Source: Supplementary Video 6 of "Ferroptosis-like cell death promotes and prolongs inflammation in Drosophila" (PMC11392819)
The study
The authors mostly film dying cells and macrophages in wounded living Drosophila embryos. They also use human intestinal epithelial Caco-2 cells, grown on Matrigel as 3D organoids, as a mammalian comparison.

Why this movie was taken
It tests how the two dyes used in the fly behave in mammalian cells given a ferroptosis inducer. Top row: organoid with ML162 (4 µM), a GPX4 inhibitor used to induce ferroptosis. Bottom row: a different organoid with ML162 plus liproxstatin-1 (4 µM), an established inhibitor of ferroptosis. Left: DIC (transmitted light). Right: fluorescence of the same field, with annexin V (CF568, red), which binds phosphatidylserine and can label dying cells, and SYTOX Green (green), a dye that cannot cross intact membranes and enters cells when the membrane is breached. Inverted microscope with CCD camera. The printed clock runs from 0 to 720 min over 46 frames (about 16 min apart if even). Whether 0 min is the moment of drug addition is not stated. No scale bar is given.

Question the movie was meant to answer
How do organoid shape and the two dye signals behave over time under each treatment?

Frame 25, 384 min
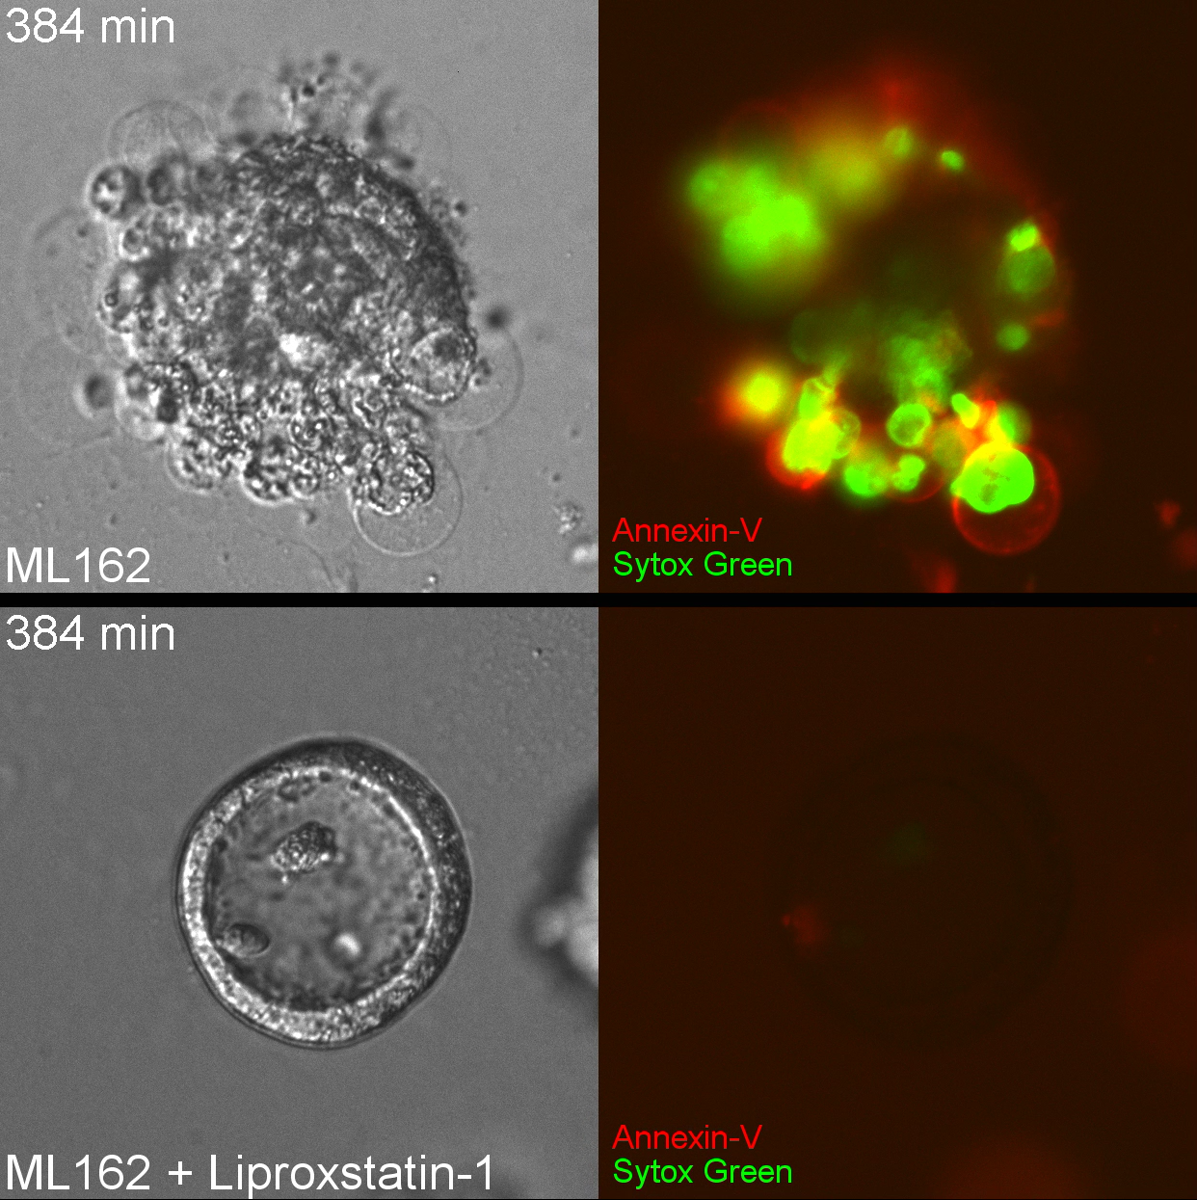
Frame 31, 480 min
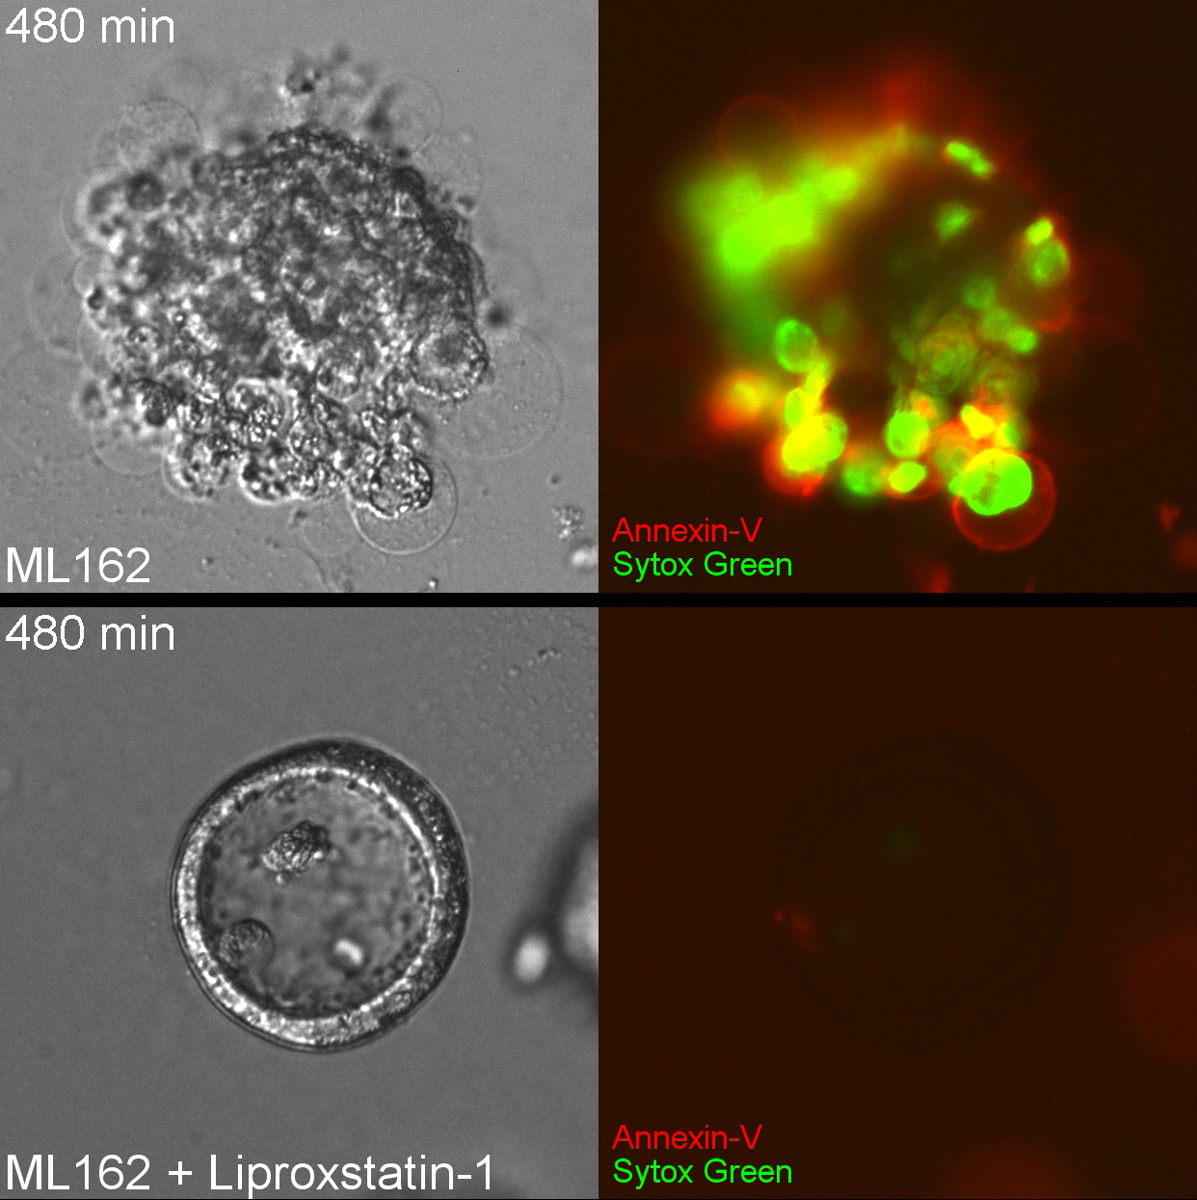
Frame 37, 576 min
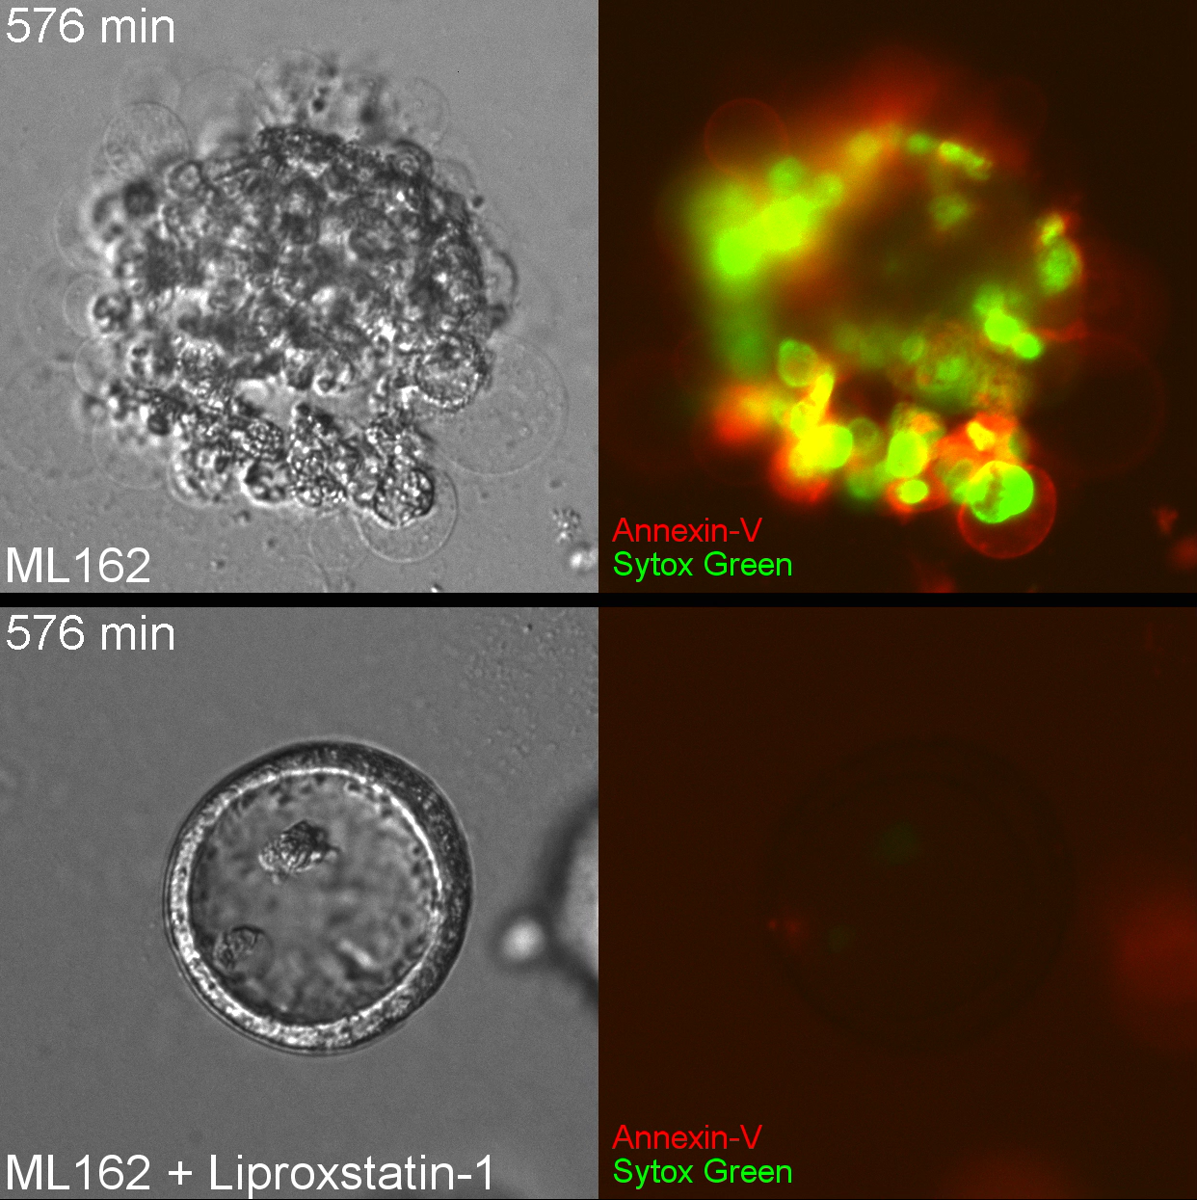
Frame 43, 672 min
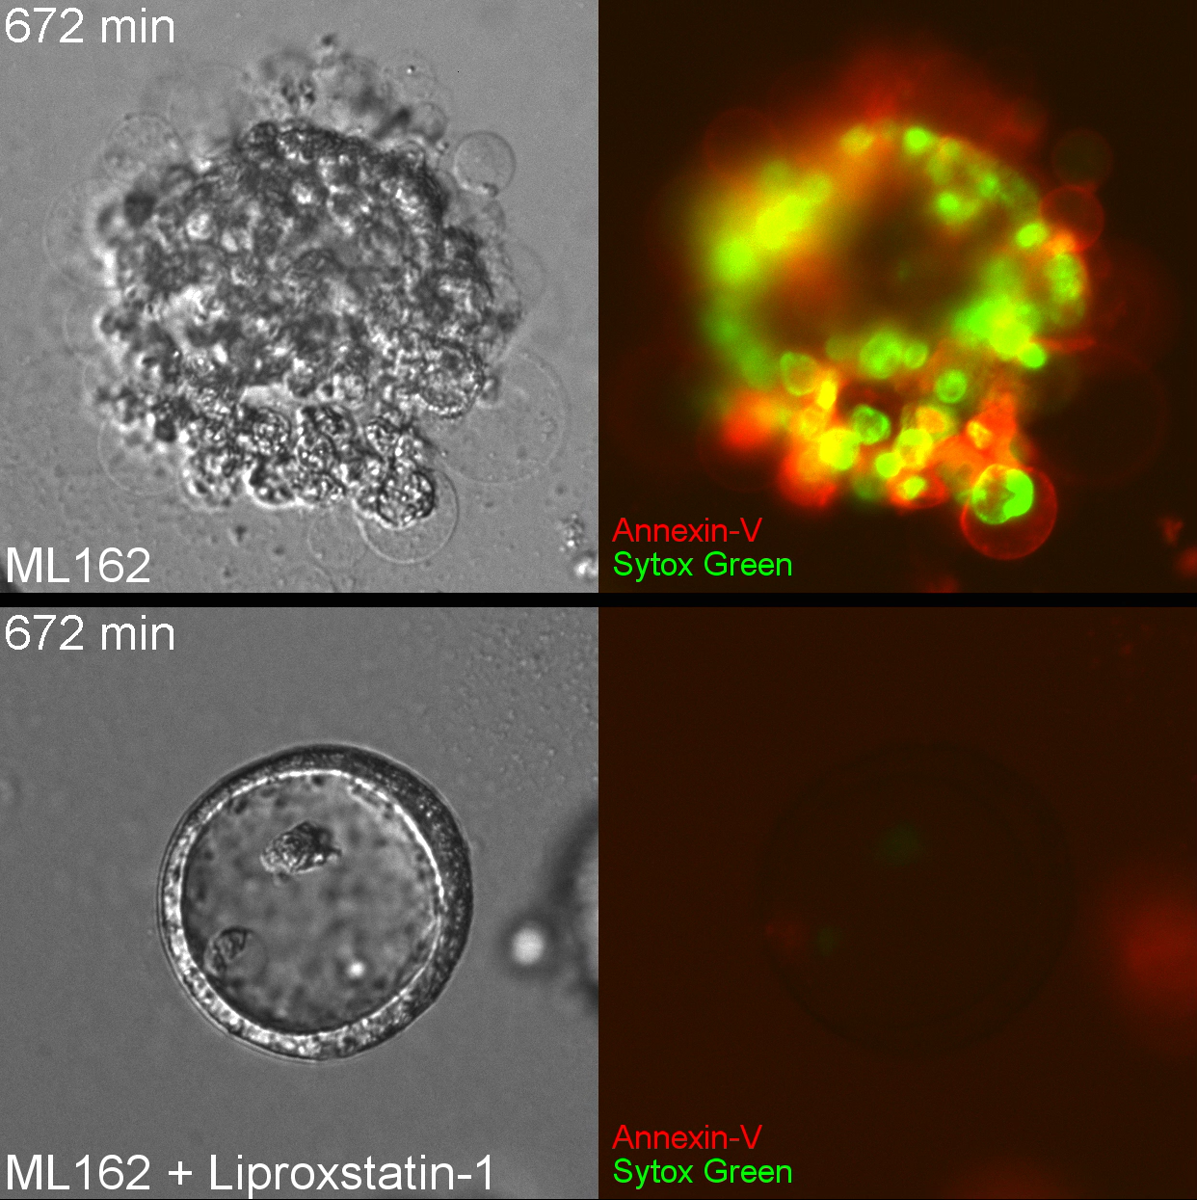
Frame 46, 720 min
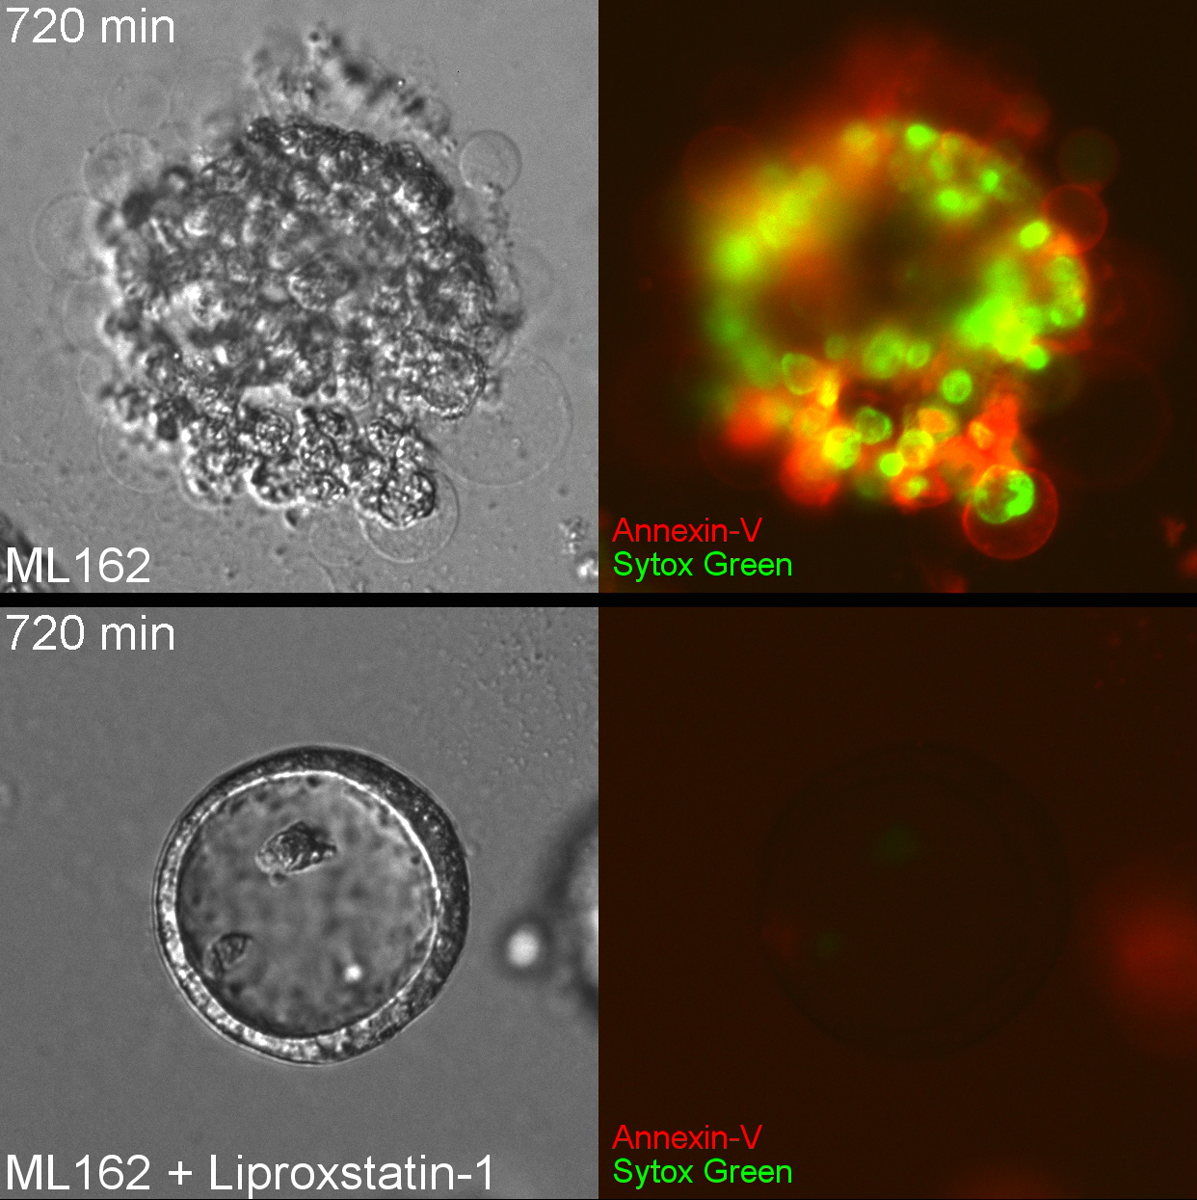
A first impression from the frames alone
Large balloon is annexin V-outlined for hours without clear SYTOX in its cell body. Seen: the balloon enlarges from about 352 min, has a faint annexin V outline by 480 min and keeps it to 720 min, while no clear SYTOX fills a body assignable to it. Known: phosphatidylserine exposure before membrane breach has been reported in ferroptotic cells. Inference: scramblase activation, peroxidation-driven loss of lipid asymmetry, or a balloon resealed from its cell body could give a long phosphatidylserine-exposed, SYTOX-excluding state. This matters because such a cell could be recognised by phagocytes before it lyses. An out-of-plane or already positive nucleus is the main alternative.

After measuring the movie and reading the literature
Balloon's cell body probably takes up SYTOX
A dying gut cell's large clear balloon does keep an annexin V outline for five hours, but a weak dead-cell-dye signal builds up over the body it surrounds within about one to one and a half hours of that outline, so this one balloon does not show an intact cell displaying an 'eat me' signal for hours.

What could not be tested comes first. The file is one widefield plane, so no measurement can prove which nucleus belongs to the balloon, and cause was not tested. All statements concern one balloon in one organoid, with one other balloon as reference.

When GPX4 is blocked, Caco-2 cells swell and a clear balloon rises around a granular body. The first reader saw one balloon with an annexin V outline and no SYTOX in its body, and suggested an intact cell exposing phosphatidylserine for hours.

The outline is real. The balloon is sharp in DIC from 352 min, its annexin V rim is absent through 400 min, appears at 416 min and remains at 720 min. That is an hour earlier than stated.

The SYTOX-free body is not confirmed. A compact SYTOX spot overlapping the body's upper-left is positive from 288 min, before the rim, and saturates near 528 min. Weak green also builds over the body, clearly above its earlier level by 464-512 min and continuing to 720 min. It is not just spot glare, which in a comparable saturated nucleus falls almost to background in 20 px, nor annexin V bleed-through, which adds about one grey level at the brightest rim.

Several measurements go the other way. The fill lags the rim by 48-96 min. Its steepest edge lies mostly inside the DIC edge, and late values touch the search limit. Some haze preceded the rim. At 480 min the profile shows no clear step. The spot and the body move together, but so does other tissue. A SYTOX-excluding stage of about an hour is therefore not excluded if the spot belongs to a neighbour.

The reference balloon argues for ordinary co-labelling. It is swollen and negative for both dyes at 112-144 min, positive for both at 160 min, and its lumen stays dark beside a saturated nucleus. A dark lumen is thus no sign of integrity, although one other balloon's lumen does turn green from 624 min. In one fly cell both signals rise within one to two 30 s frames and end in the same geometry.

The source paper reports swelling with co-labelling, and Fig 3g magnifies an annexin V balloon with a SYTOX nucleus to one side. Annexin V before dye entry in ferroptosis is already published from flow cytometry (PMC6368547); another paper finds dye entry early and annexin V late (PMC12500960).

Ordinary ballooning with co-labelling is the best reading, about 0.75. An intact, annexin V-exposing state lasting hours is not supported.

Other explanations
1. Annexin V-positive stage that excludes SYTOX (scramblase or peroxidation), about 0.12; for hours, lower. For: firm body fill lags the rim by 48-96 min; such cells exist in Jurkat ferroptosis by flow cytometry. Against: overlapping spot positive from 288 min; none in the first balloon at 16 min sampling.
2. Spot and fill belong to a cell above or below, about 0.2 for the spot and 0.15 for the fill. For: similar motion of all patches; step inside the DIC edge; haze before the rim. Integrity would then be untestable, not shown.
3. Resealed or detached balloon, about 0.05. Body and balloon stay in contact; no lumen marker exists.
4. Bleed-through of annexin V into green, about 0.03. Against: at the first balloon's rim, red about 40-80 above background adds only 0.6-1.2 green levels.
5. Rim is a display or codec artefact, under 0.03: absent to 400 min, follows the DIC outline for the rest of the movie.
Rivals 1 and 2 overlap, so the figures do not sum to 1.

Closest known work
Nearest: PMC6368547 (passages opened). Annexin V-positive, PI-negative ferroptotic Jurkat cells at 3-5 h by flow cytometry, and uptake by macrophages. It already reports the proposed idea; it lacks single-cell duration and epithelium. Left as new by this movie: nothing established.
PMC11392819 (source; passages, figures): same balloon geometry and co-labelling.
PMC12500960 (passages opened): impermeant dye early, annexin V late, possibly through pores.
PMC10987646 (passages opened): ML162-treated macrophages balloon and then lose integrity through NINJ1; Ninj1-null cells keep balloons; no annexin V passage returned.
PMC6562394 (passages opened): TMEM16F in ferroptotic death and scrambling; no balloon imaging seen.
PMC6551822 (search listing only): phosphatidylserine in necroptosis.

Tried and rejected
Automatic circle fit failed; replaced by hand-anchored circles checked on overlays. Co-movement as proof of spot ownership: rejected, neighbours move alike. Dark red interior as proof of annexin V exclusion: rejected, haze makes the interior brighter than outside. My first statement that body fill starts within a frame of the rim: withdrawn after the edge-step test. My general statement that lumens bind no SYTOX: narrowed, since one upper-right balloon has a green lumen from 624 min. Upper-left and upper-right balloons gave no usable order. Lip-1 intensity check was spoiled by label text.

